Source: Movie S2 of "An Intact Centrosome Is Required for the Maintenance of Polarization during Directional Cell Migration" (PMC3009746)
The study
The authors use a femtosecond near-infrared laser to irradiate the centrosome, or a cytoplasmic region without it, in migrating cultured cells, and follow cell shape, migration and the cytoskeleton.

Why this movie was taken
It is the control, in which a random cytoplasmic spot away from the centrosome receives the same laser settings and area as in centrosome irradiation. The cell is a single human osteosarcoma (U2OS) cell stably expressing GFP-centrin, which labels the centrosome; migration was stimulated with BMP-2. The movie is phase contrast only, one panel, so GFP is not shown. The printed clock runs from 0 to 640 min over 65 frames, about 10 min apart (the caption says 5 min, for 10.8 h). A related figure describes about 30 min of filming before irradiation, then repositioning of the cell; whether that timing applies exactly to this file is not stated. No scale bar is visible.

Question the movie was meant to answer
What happens, if anything, to the cell's shape, front-to-back organisation and movement over the hours around laser exposure of the cytoplasm?

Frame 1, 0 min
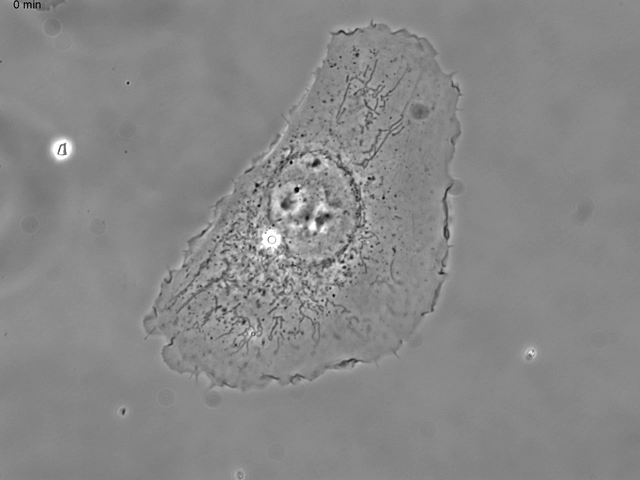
This is an isolated U2OS cell crawling on a flat substrate, touching no neighbour; only a small ruffled edge, probably of another cell, enters a far corner of the field. In such a cell actin polymerisation pushes out thin lamellipodia, adhesions grip, and myosin contraction draws in the sides and rear. From other work, microtubules, many of them anchored at the centrosome beside the nucleus, help keep one side as the front by guiding traffic and regulating adhesion and contractility. The study asks how far that polarity depends on the centrosome. This control asks whether the same light dose to other cytoplasm disturbs it.

The cell is healthy, well spread and in interphase: its large nucleus has an intact outline and dark nucleoli, and its mitochondria are long, separate threads rather than swollen fragments. They crowd one side of the nucleus and reach toward both ends of the cell, probably along microtubules. Dark folds along the broad, convex margin suggest active ruffling over a thin, organelle-poor lamella, while the opposite side is straighter and slightly concave, as expected of an edge under tension. The convex side is therefore a candidate front, but ruffles also occur at both ends, and one frame cannot establish direction.

Phase contrast does not identify the centrosome. The refractile body beside the nucleus could be a vacuole or adhering debris, and nothing marks it as a laser lesion. Irradiation has probably not happened yet.

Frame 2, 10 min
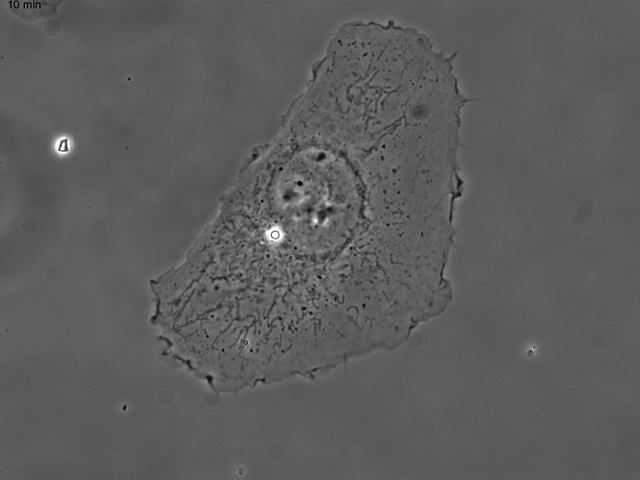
The cell is sampling its surroundings with local protrusions rather than moving its body. Against debris on the dish, the nucleus hardly shifts, while the margin remodels within 10 minutes. Small dark ruffles now rise along the concave side beside and above the nucleus, and one end trades a smooth, rounded lamella for several dark folds, probably where actin-driven membrane failed to adhere and lifted back. A small lobe extends at the corner of the convex margin, whose main ruffle has changed position. Thin spikes near the opposite end could be filopodia or retraction fibres.

This weakens my reading of the concave side as a purely tensioned, quiet edge: no front has yet won out.

Inside, the mitochondria remain long threads but have rearranged, some reaching further into the ruffling end, and a small refractile vesicle has moved outward, consistent with microtubule transport. Sharper focus may explain part of their clarity. Nothing suggests laser injury.

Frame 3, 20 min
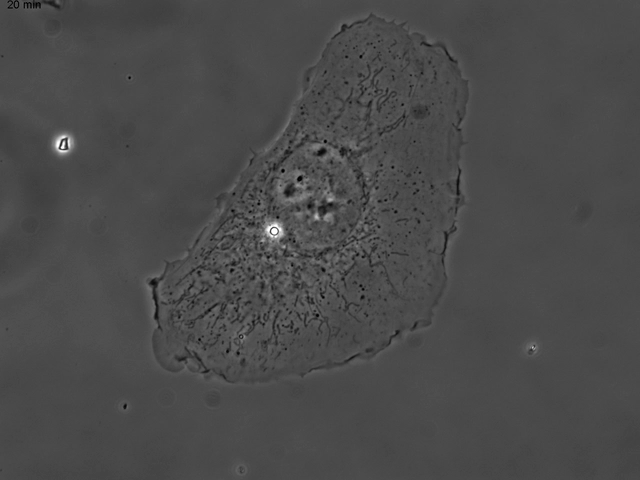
The cell is still testing several edges, with protrusion in some places balanced by withdrawal in others. At the mitochondria-rich end, a smooth, organelle-free lobe has spread beyond the folded margin, leaving dark folds at its base. Its flat, low-contrast look suggests a new actin-driven lamellipodium beside failed ruffles, though one frame cannot show whether it has adhered; a bleb would probably look rounder and more refractile, but cannot be excluded. The opposite end has also advanced, and the nearby convex margin has filled out where thin spikes stood, perhaps as lamella spread between them.

Meanwhile the small corner lobe has withdrawn and the adjoining margin has drawn in behind a dark fold, so that extension did not last. The nucleus and the refractile body beside it have shifted slightly toward the far end relative to debris, too little to call migration.

The mitochondria remain mostly threadlike. The small vesicle has moved back with the surrounding cytoplasm, weakening the case for sustained outward transport. No laser lesion is recognisable.

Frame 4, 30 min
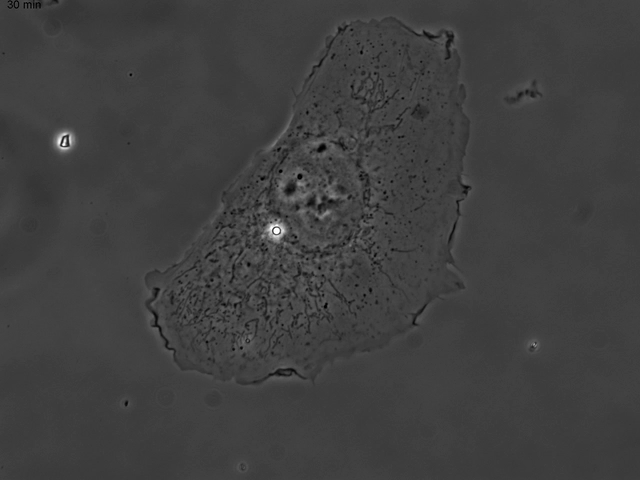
The cell is still turning its protrusions over without choosing a front. The smooth lobe at the mitochondria-rich end has gone within 10 minutes, leaving the margin drawn in behind a long dark fold. It probably failed to build lasting adhesions and folded back, though retraction of a bleb would look similar at this interval. A new smooth lobe has started at the neighbouring corner, the convex corner that withdrew has re-extended as a pointed lamella, and folds now mark both sides of the opposite end. The concave side beside the nucleus has lost its small protrusions and straightened, as an edge under actomyosin tension would.

Relative to debris, the nucleus has barely moved. Near the mitochondria-rich end, the mitochondria look shorter and less radially aligned, but longer threads persist elsewhere, so rearrangement or a focus change is likelier than general stress. Irradiation may fall around now, but no lesion is visible.

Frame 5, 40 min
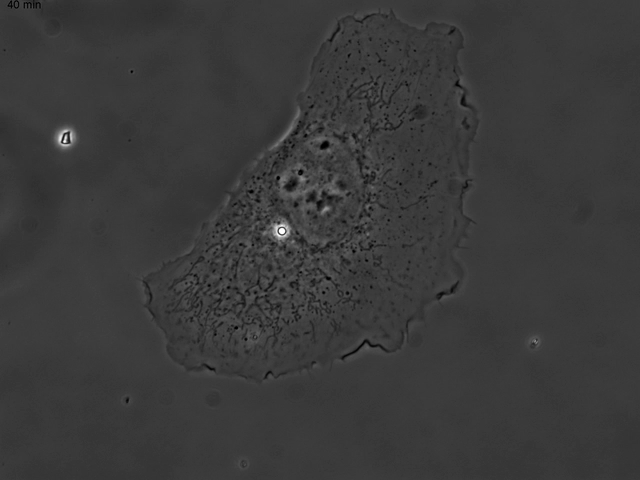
The cell now shows a weak bias toward its convex side. Thin lamella has filled out much of the convex margin, including the corner near the mitochondria-rich end, while the concave edge beside and above the nucleus has drawn in further and gained a bright phase halo, as a thicker edge under actomyosin tension might. This favours the convex side as the candidate front, but only over one interval: new folds there show that some protrusions still lift back, and the nucleus is nearly stationary relative to debris. The smooth lobe at the concave-side corner has become a pointed tip, another brief extension.

The mitochondria remain threadlike, now more curled and interconnected, and a few threads reach further toward the convex margin. That argues against the shortening at 30 min being stress.

If the published timing applies, this may be the first frame after exposure, yet the cell shows no recognisable lesion, blebbing or collapse. Any early response is indistinguishable from the earlier edge turnover.

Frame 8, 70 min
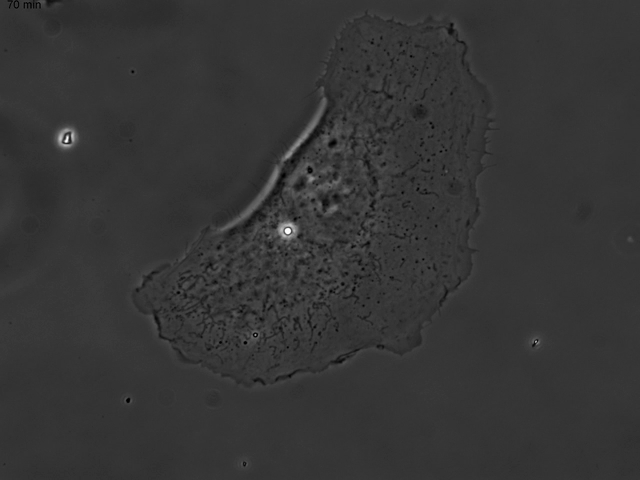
The cell is breaking symmetry: its concave side is becoming the rear and its convex side the front. Beside the nucleus, the concave edge has pulled in progressively, its bright phase halo lengthening above a point that still held at 60 min. By 70 min the edge below has also contracted, leaving two smooth arcs that meet at a small cusp. This shape suggests an actomyosin-tensioned edge hung between adhesions, with fine threads outside it that are probably retraction fibres. Meanwhile the convex margin has advanced as broad, thin lamella, although spikes and folds show it is still uneven.

The nucleus and its refractile neighbour have shifted slightly toward the convex side relative to debris, mainly in the last 10 minutes, as expected if rear contraction helps move the body. Both ends still ruffle.

The central mitochondria and nucleus look blurred, but debris has sharpened, so a focus change, perhaps with thickening of the cell body, is likelier than damage. If exposure has occurred, it has not prevented polarisation; whether it influenced the timing cannot be told.

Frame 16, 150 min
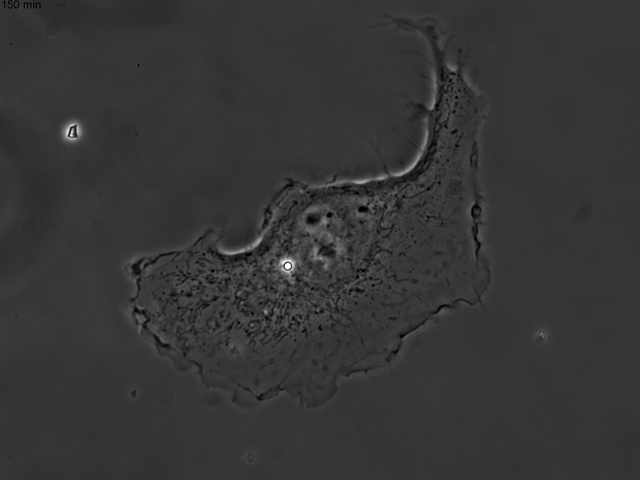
The cell has gone from choosing a front to moving its body. Relative to debris, the nucleus and its refractile neighbour travel steadily toward the convex margin nearer the mitochondria-rich end, covering a little over half a nuclear width. The nucleus also turns: its nucleoli rotate together by roughly 35°, nearly all between 90 and 150 min, while the rear edge is sweeping in against it. Shear or torque from that contracting edge is a plausible cause, but the movie cannot show the force. The margin ahead advances as thin lamella, although folds show that some protrusions still lift back.

The far end loses most of its breadth from about 100 min, as its concave edge peels inward and leaves branched fibres, very probably retraction fibres at lingering adhesions. By 150 min it is a narrow tail. The likely cause is actomyosin contraction combined with adhesion release, though the tip still holds. The stretch of the convex margin along this tail has stalled and folded, so the front is now confined to the part ahead of the nucleus.

The rear is not fully quiet: beside the nucleus, part of the bright edge gives way to a small folded protrusion in the last 10 minutes.

Mitochondria remain threadlike, some aligned along the tail. If exposure came near 30 min, the cell has since polarised and moved, with no sign of lasting injury.

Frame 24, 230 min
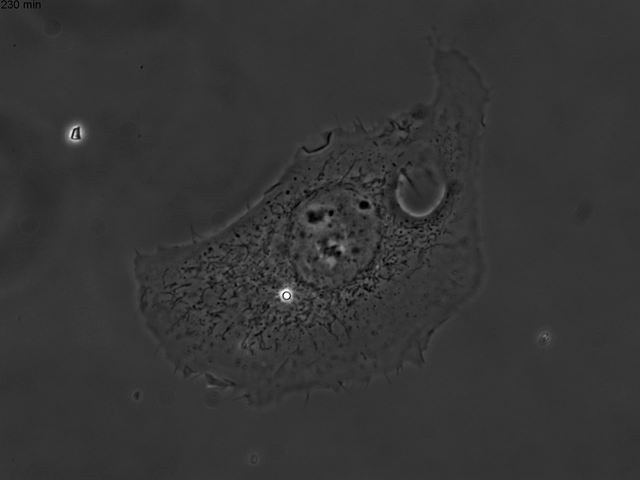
The cell loses the front-to-back polarity it had gained: its former rear becomes protrusive and its advance stalls. By 160 min a broad, ruffled lamella has burst from the tensioned edge beside the nucleus, making the small fold at 150 min a likely precursor. The neighbouring arc has filled in by 180 min. The tail first thins to a strand and shortens from its tip, leaving fibres, until about 190 min; then, instead of detaching, it re-spreads abruptly by 200 min. Contractility has probably relaxed there, letting Rac-driven actin assembly take over.

The new lamella and tail close around the bay between them, leaving by about 220 min a bright-rimmed gap. It formed by enclosure, so it is neither a vacuole nor a laser lesion. Its bright rim suggests that it is still an edge under tension; dark folds cross part of it at 230 min, but one frame cannot show whether membrane is closing it.

The old front gains no net ground, and the nucleus barely moves or turns relative to debris. The refractile body separates from the nucleus after 200 min, so its position does not track the nucleus reliably.

The polarity of 150 min has thus not lasted. Mitochondria remain threadlike, and this late reversal could be ordinary switching; an effect of the laser cannot be judged from it.

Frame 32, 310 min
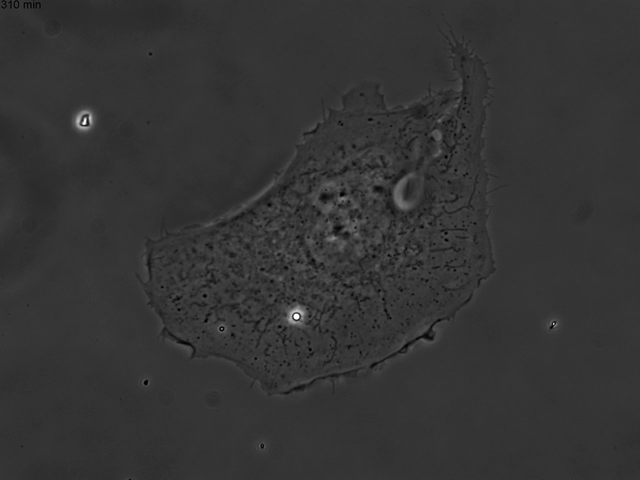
The cell stays unpolarised: protrusion at the former rear continues, but the body does not follow it. Relative to debris, the lamella beside the nucleus advances, ending at 310 min with a small spiky lobe, while the nucleus shifts only slightly in that direction. The old front gains little ground and ends with long dark folds, probably protrusions lifting back for want of firm adhesion.

The tail's re-spreading did not last: it has narrowed again, most clearly by 310 min, leaving branched fibres at its tip, consistent with renewed contraction against lingering adhesions.

The enclosed gap first widens rather than heals. The folds inside it clear by 240 min, and its smooth, bright rim enlarges, reaching its greatest size at 290 min, when it lies against the nucleus. Tension in the surrounding cytoplasm is the likely driver. In endothelial cells, holes through a cell are bounded by an actomyosin cable and close when lamellipodia extend into them (PMC5490010). Here closure is fast: the gap narrows at 300 min and by 310 min is a small oval with remnants toward the tail, probably as membrane advances from its sides.

The refractile body moves further from the nucleus until about 260 min, then stalls. Mitochondria remain threadlike; the blurred nucleus reflects focus, and no late laser damage is evident.

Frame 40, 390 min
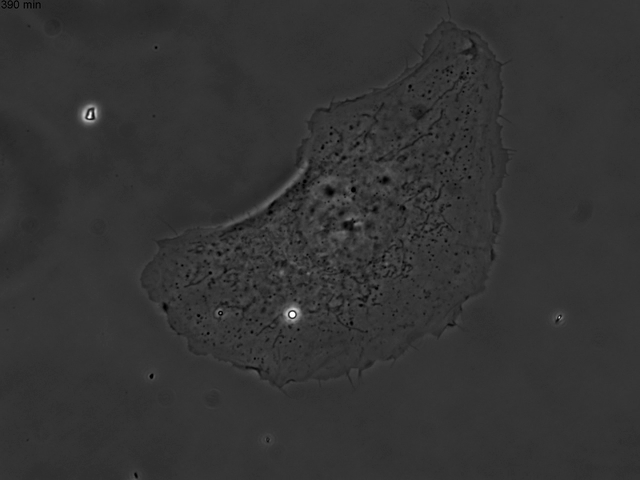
The cell repairs its outline and starts to polarise again. The enclosed gap breaks into several bright-rimmed pieces by 320 min and is gone by 350 min. Threadlike mitochondria now lie across its site, so the cytoplasm there looks continuous, probably because the converging lamellae fused rather than merely abutted.

The tail stays narrow until about 340 min, then spreads quickly into a broad lobe by 360 min, outgrowing its old fibres. The contraction I read at 310 min was thus temporary. Mitochondria align along this arm, probably on microtubules.

The concave edge divides: beside the nucleus and toward the mitochondria-rich end it draws in and its halo brightens by 380–390 min, suggesting actomyosin tension, while lamella persists beyond a sharp step. Parts of the convex margin lose their long folds and advance modestly.

The shape again suggests a convex front, but the nucleus barely moves relative to debris. Such recovery argues against lasting laser injury, if exposure occurred.

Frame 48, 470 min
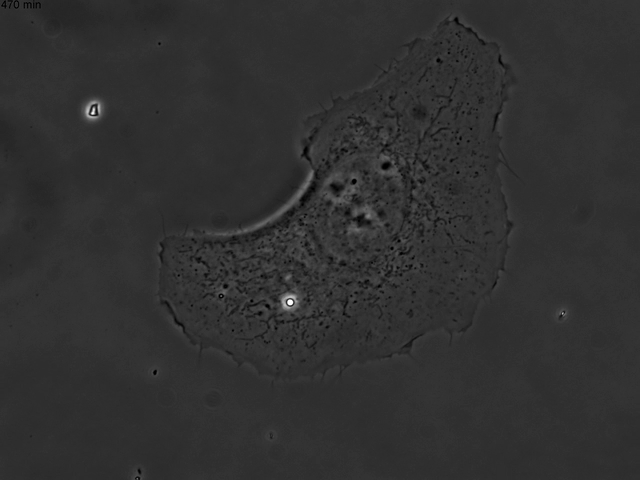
The cell deepens its new polarity, but the body still hardly follows. Beside the nucleus, the tensioned concave edge draws in, and by about 430 min the lamella that lingered beyond the sharp step is absorbed into it, giving one smooth, bright-rimmed arc. Actomyosin contraction probably spread along that side. Opposite, the convex margin gains a little net ground despite large folds that come and go, while the mitochondria-rich end withdraws slightly.

In the last 10 minutes, a thin, folded lamella re-emerges from the arm-side end of the arc, so this rear remains open to protrusion, as at 150–160 min.

The nucleus barely translates relative to debris, but its nucleoli turn together by roughly 10–15°. Rotation fits forces from microtubule motors or actin flow, though the movie cannot separate them. Its clearer outline is mainly focus.

The refractile body drifts outward, then back. Mitochondria stay threadlike, with no sign of late injury.

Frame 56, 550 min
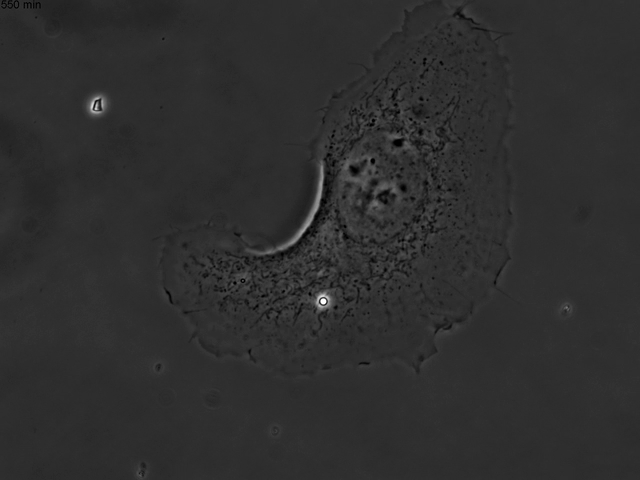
The cell contracts its rear and the body begins to follow, though modestly. From 470 to about 520 min the concave edge pulls inward, deepening fastest near the mitochondria-rich end and leaving fine threads outside it, probably retraction fibres. The refractile body swings toward the nucleus until about 500 min, as if cytoplasm were being carried by this contraction, but does not stay with it: by 550 min it lies farther from the nucleus than at 470 min. Relative to debris, the nucleus moves about a fifth of its width toward the convex side and arm, and its nucleoli turn together by about 10°.

The front does little of this work: the convex margin ruffles with almost no net gain. Instead, lamella emerges around the mitochondria-rich tip by 510 min and fills the edge beside it. On the arm side, the fold seen at 470 min is partly drawn in, then thin lamella widens that flank and the arm tip extends. Actomyosin tension thus persists mainly beside the nucleus while both flanks protrude, so polarity remains incomplete. Mitochondria stay threadlike, with no sign of injury.

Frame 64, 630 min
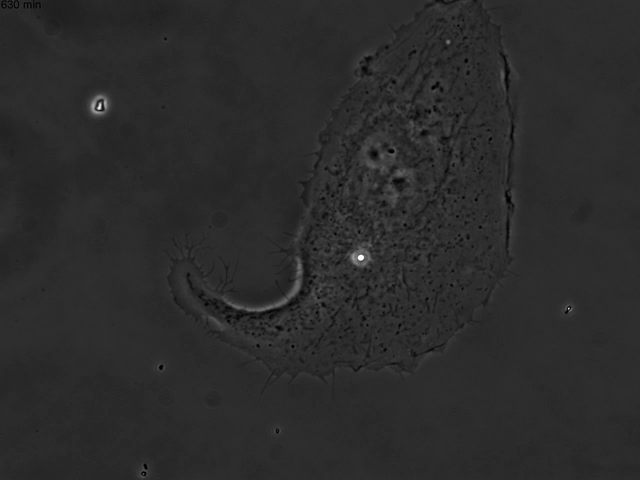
The cell moves its contractile region instead of simply deepening the old rear. The mitochondria-rich end, where lamella had spread, becomes the tail. Its concave edge peels back by 590 min, branched fibres appear by 600 min, probably retraction fibres on lingering adhesions, and by 630 min it is a thin hook packed with mitochondria. Actomyosin contraction with incomplete adhesion release is the likely cause, since the tip still holds and keeps a thin rim of lamella.

Beside the nucleus the opposite happens. A dark ruffle erupts from the tensioned edge by 590 min and spreads as spiky lamella, confining the bright edge to the tail's bay. This repeats the rear reversal of 160 min, so tension there was again temporary.

The nucleus shifts about a fifth of its width toward the arm and convex side, and its nucleoli turn together by nearly 20° by 600 min, then about 10° back, so its rotation again accompanies a change of rear. The refractile body draws away from the nucleus until 590 min, then moves rapidly toward it, probably carried by cytoplasm leaving the tail. The convex margin folds without clear advance, and the arm tip is out of view. Nothing suggests late injury.

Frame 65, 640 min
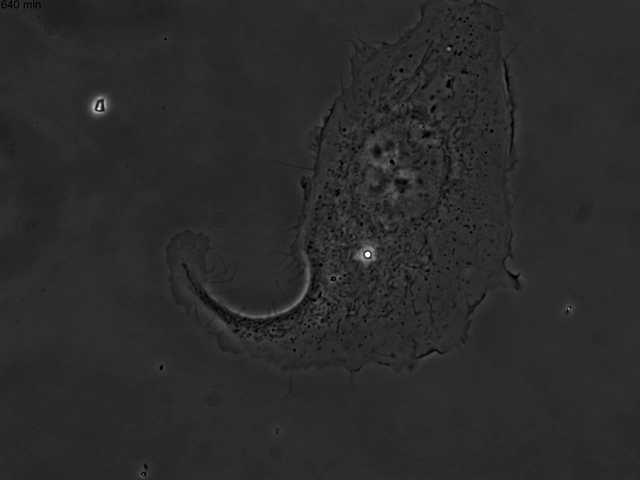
The cell keeps contracting its rear bay while the tail tip protrudes again. The bright concave edge draws inward toward the cell body and the tail's mitochondria-packed core thins, which suggests continued actomyosin tension. Around that core, a thin, smooth lamella fans out over the tip and outer flank, replacing many spikes. The tail I described at 630 min is therefore not simply retracting; actin assembly has probably resumed there before adhesions released.

Beside the nucleus, the spiky lamella gives way to a long dark fold, while a pointed lobe extends toward the arm. The convex margin withdraws near a thick corner fold, so it is not a stable front. The nucleus barely shifts, and the refractile body moves slightly closer to it.

Across the movie, the cell repeatedly gains and loses polarity but moves only modestly overall. Its threadlike mitochondria and vigorous edges show no lasting laser injury. With exposure unmarked and only one cell, subtler effects on polarity cannot be excluded.

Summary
A crawling U2OS cell moves when actin-driven lamellae win on one side while actomyosin tension and adhesion release draw in another. From other work, microtubules help stabilise that asymmetry.

From 0 to 40 min, this cell tested several edges without choosing a front. From 70 to 150 min it polarised: the concave edge contracted, the far end narrowed into a tail, and the nucleus moved a little over half its width toward the convex margin near the mitochondria-rich end, turning by roughly 35°. From 160 min the rear reversed into lamella, which closed with the re-spreading tail around a gap by about 220 min. The gap widened until 290 min, shrank abruptly and was gone by 350 min; the tail narrowed again, then spread into a broad arm by 360 min. A smooth, tensioned rear rebuilt by 470 min. From 550 to 640 min the mitochondria-rich end became a hooked tail, while new lamella erupted beside the nucleus.

Relative to debris, the nucleus ended a little over half its width from its start, toward the convex side. Its path was longer: the early move toward the mitochondria-rich end was largely undone after 400 min as it drifted back toward the arm. Mitochondria stayed largely threadlike.

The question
Partly. The cell stayed spread, with vigorous edges and no collapse, and it could still polarise, lose polarity and rebuild it (150, 230, 470 and 640 min). If exposure fell near 30 min, cytoplasmic irradiation did not abolish front-to-back organisation, since clear polarisation came afterwards (70–150 min). No change between 30 and 40 min stands apart from the earlier edge turnover.

The study's centrosome-irradiated U2OS cell (Movie S1) behaves differently. It keeps a crescent with a tensioned rear for roughly the first 80–90 min, rounds into a nearly smooth disc over about four to five hours, and rebuilds no rear in the remaining 14 or so hours. The control stayed elongated and repeatedly formed new tensioned rears and tails. That contrast supports a centrosome-specific effect rather than general light damage. It also fits centrosome-deficient epithelial cells, in which Rac1 becomes active around the whole periphery and polarity is lost (PMC6369537). It remains one cell against one.

The movie cannot show that the laser had no effect. Exposure is unmarked, no lesion is recognisable, the centrosome is invisible and the baseline is short. The later instability could be ordinary for an isolated BMP-2-stimulated cell; judging it needs several unirradiated cells.

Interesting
1. The rear beside the nucleus twice turned into lamella (150–160 and about 590 min). Tension there may be self-limiting, with relaxed contractility allowing Rac activity; in another migrating cell line, mutual inhibition of RhoA and Rac1 keeps the rear contractile until a wave of GTPase activity disturbs it (PMC7380942). The reversals are clear; the mechanism is a guess. RhoA and Rac biosensors, with local optogenetic RhoA activation, could test it.

2. The cell enclosed a bare gap by about 220 min, let it widen until 290 min, and erased it by 350 min, after which mitochondria crossed the site. Widening then rapid closure suggests rim tension giving way to protrusion. Its own lamellae may have fused; closure is clear, but fusion is only probable, because overlap could look similar. A membrane label in three dimensions, with photobleaching across the seam, would distinguish them.

3. The nucleus rotated both ways. Its nucleoli turned together by roughly 35° between 90 and 150 min, as the rear swept in and the nucleus moved, held near that angle or slightly beyond until about 380 min, and turned back by some 20–25° by 540 min. They then turned forward again by about 20° by 600 min, when the rear was relocating, and partly back. Rotation thus often accompanies changes of rear. In isolated epithelial cells nuclear rotation is driven by actomyosin (PMC12387757); here the cause is unknown, and dynein could contribute. Tracking labelled chromatin while inhibiting dynein, myosin or LINC-complex coupling would test it.

